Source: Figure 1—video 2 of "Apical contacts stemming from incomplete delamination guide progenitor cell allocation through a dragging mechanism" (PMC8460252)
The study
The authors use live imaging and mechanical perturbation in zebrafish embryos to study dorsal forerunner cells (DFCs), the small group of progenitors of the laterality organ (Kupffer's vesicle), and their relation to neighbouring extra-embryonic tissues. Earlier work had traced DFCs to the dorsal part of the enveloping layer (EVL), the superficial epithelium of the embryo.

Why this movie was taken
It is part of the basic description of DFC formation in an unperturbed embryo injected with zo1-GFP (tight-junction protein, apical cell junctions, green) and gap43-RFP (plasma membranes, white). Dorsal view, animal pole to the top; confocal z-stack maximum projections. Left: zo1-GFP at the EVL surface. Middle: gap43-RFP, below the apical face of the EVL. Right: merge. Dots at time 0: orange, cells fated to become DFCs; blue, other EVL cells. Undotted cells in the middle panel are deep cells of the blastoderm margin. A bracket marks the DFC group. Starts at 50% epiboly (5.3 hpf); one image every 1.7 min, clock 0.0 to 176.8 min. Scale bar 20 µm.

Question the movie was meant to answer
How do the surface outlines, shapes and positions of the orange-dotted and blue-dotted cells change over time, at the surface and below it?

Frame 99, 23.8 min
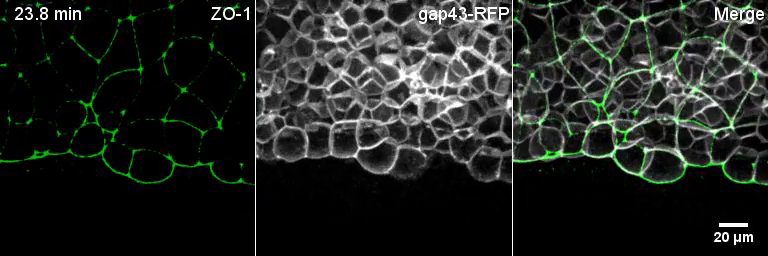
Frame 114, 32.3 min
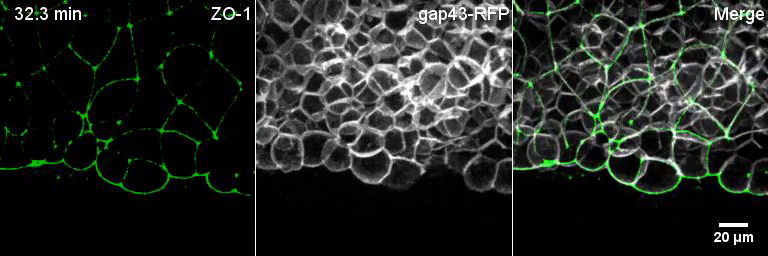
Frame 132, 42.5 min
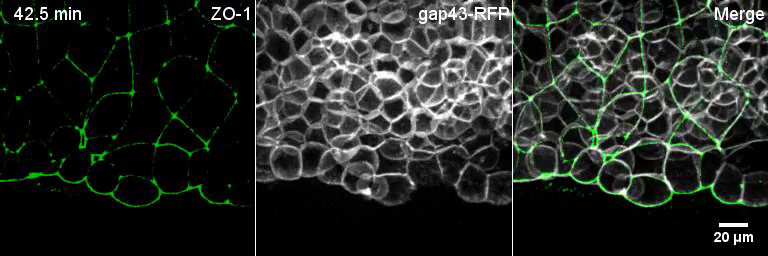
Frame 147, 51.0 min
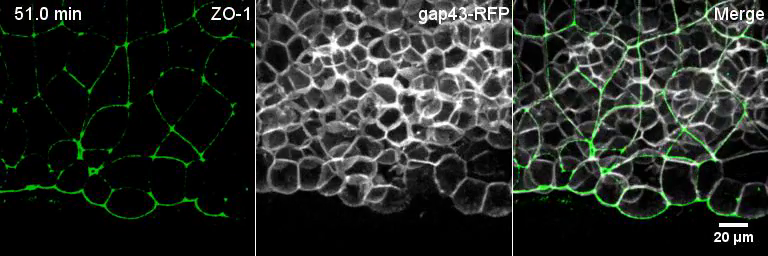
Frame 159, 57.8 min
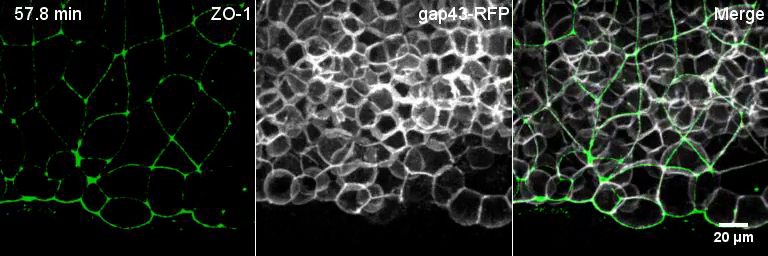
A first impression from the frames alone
DFCs delaminate incompletely and are apparently towed by retained apical attachments. Seen: apices shrink to bars, wedges and foci that stay in the ZO-1 network for over an hour, while the broad bodies lie beneath the EVL and mostly animal to their apices. The border, foci and bodies advance together (for example about 33 µm between 76.5 and 100.3 min). The deep-cell edge falls behind and a wide, nearly empty gap opens. Known: delaminating cells usually lose their apical junctions, and epiboly pulls the EVL margin through the YSL. Inference: a body trailing behind a leading apex is the geometry expected of passive towing, so unfinished delamination could be a guidance mechanism rather than a delay. Active crawling at the same speed is not excluded.

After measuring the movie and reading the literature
Organ founder cells are dragged by surface attachments
Zebrafish cells that will build the left-right organ keep tiny attachments to the spreading surface layer and move with it ahead of the slower deep cells, and the source paper already reports this and tests that the attachments pull them.

Dorsal forerunner cells begin as surface cells of the enveloping layer and sink beneath it. The reader proposed that they at first keep hold of the surface, and that these points tow them vegetally. The observation holds. The towing reading is supported for attached cells, but by other experiments rather than by this movie, and it is the paper's own title claim.

What is not shown here comes first. The movie has no cut and no depth, so it cannot show force. I did not cut or trace a neck; I paired only one body with its own apex.

In this one embryo, 3 of 3 tracked apices shrank yet stayed in the ZO-1 network for 64.6 minutes, and strong foci remained to the end. Between 100 and 141 minutes apices moved at 1.7-1.8 µm/min, two margin vertices at about 1.6, and bodies at 1.5-1.7, while the deep-cell edge moved at 0.4. The comparison is within the same images, so stage drift cannot create it. From 76.5 to 100.3 minutes, the margin, two apices and 3 of 4 bodies advanced 33-36 µm; the fourth body was poorly tracked and gave 22. The paired cell's apex lay 7-11 µm vegetal of its body at the 8 times that could be outlined. An apparent growth of this lag in my earlier tracking was an error of seed placement and is withdrawn.

The causal tests are the authors'. A cut in the surface layer vegetal to two attachments made attachments and bodies recoil. Cutting or weakening the yolk actomyosin ring slowed the DFCs. DFCs without Rac-driven protrusions still travelled. Seventeen isolated attached cells moved persistently; twenty detached ones did so much less. The attachment itself was not cut.

Two results narrow the claim. Only about a quarter of DFCs are still attached at 75% epiboly, and the cluster later uncouples from the surface layer. One detached cell still made about 82 µm of vegetal progress in 76 minutes, against about 108 µm for an attached one. The paper explains followers by E-cadherin contacts between DFCs.

Figure 1E and F are made from this movie and include depth sections of two cells with retained attachments. In killifish, deep cells are dragged by the spreading surface layer through adhesion without stable anchoring. The finding is right and already published with this movie, so its interest here is low.

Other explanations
1. Active crawling at the same speed. For: DFCs make protrusions. Against: these are mainly lateral and animal, Rac1-T17N cells still move vegetally, and bodies recoil on cutting. About 0.04 as the main cause for attached cells.
2. Adhesion to the EVL underside or to neighbours, not the foci. For: the growing detached fraction still travels with the cluster, and the paper assigns this to E-cadherin contacts. Against as sole cause: isolated attached and detached cells under the same EVL differ. About 0.05 for attached cells; the likely main route for detached cells in the cluster.
3. Drift or projection artefact. Against: deep edge 0.41 and DFC structures about 1.6 µm/min in the same images. About 0.01.

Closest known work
PMC8460252 (source, opened): the same claim from the same movie, with perturbations; nothing of substance is left as new.
PMC5465322 (killifish, opened at passages): EVL spreading drags deep cells through E-cadherin adhesion; they are not stably anchored and keep random motility.
PMC5561127 (zebrafish olfactory placode, opened at passages): bodies move passively away from anchored axon tips; there the anchor is fixed and not required for movement.
PMC4958335 (Eph/ephrin in DFCs, abstract opening only): protrusions and cluster boundary.
Oteiza 2008 and Ablooglu 2010, not opened: cited in the source for ZO-1 puncta between DFCs and EVL.

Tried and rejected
A check: misplaced seeds. A check apex-body lag of -2 to 14 µm: template on the triangle corner, replaced by a check. A check outlines at 6 of 14 times: failed. A check: gap and late margin values spoiled by text, bodies and the field edge, replaced in a check. A check: yellow centroid at 50 min contaminated by the label. Speeds before 76.5 min were not compared across the field shift.

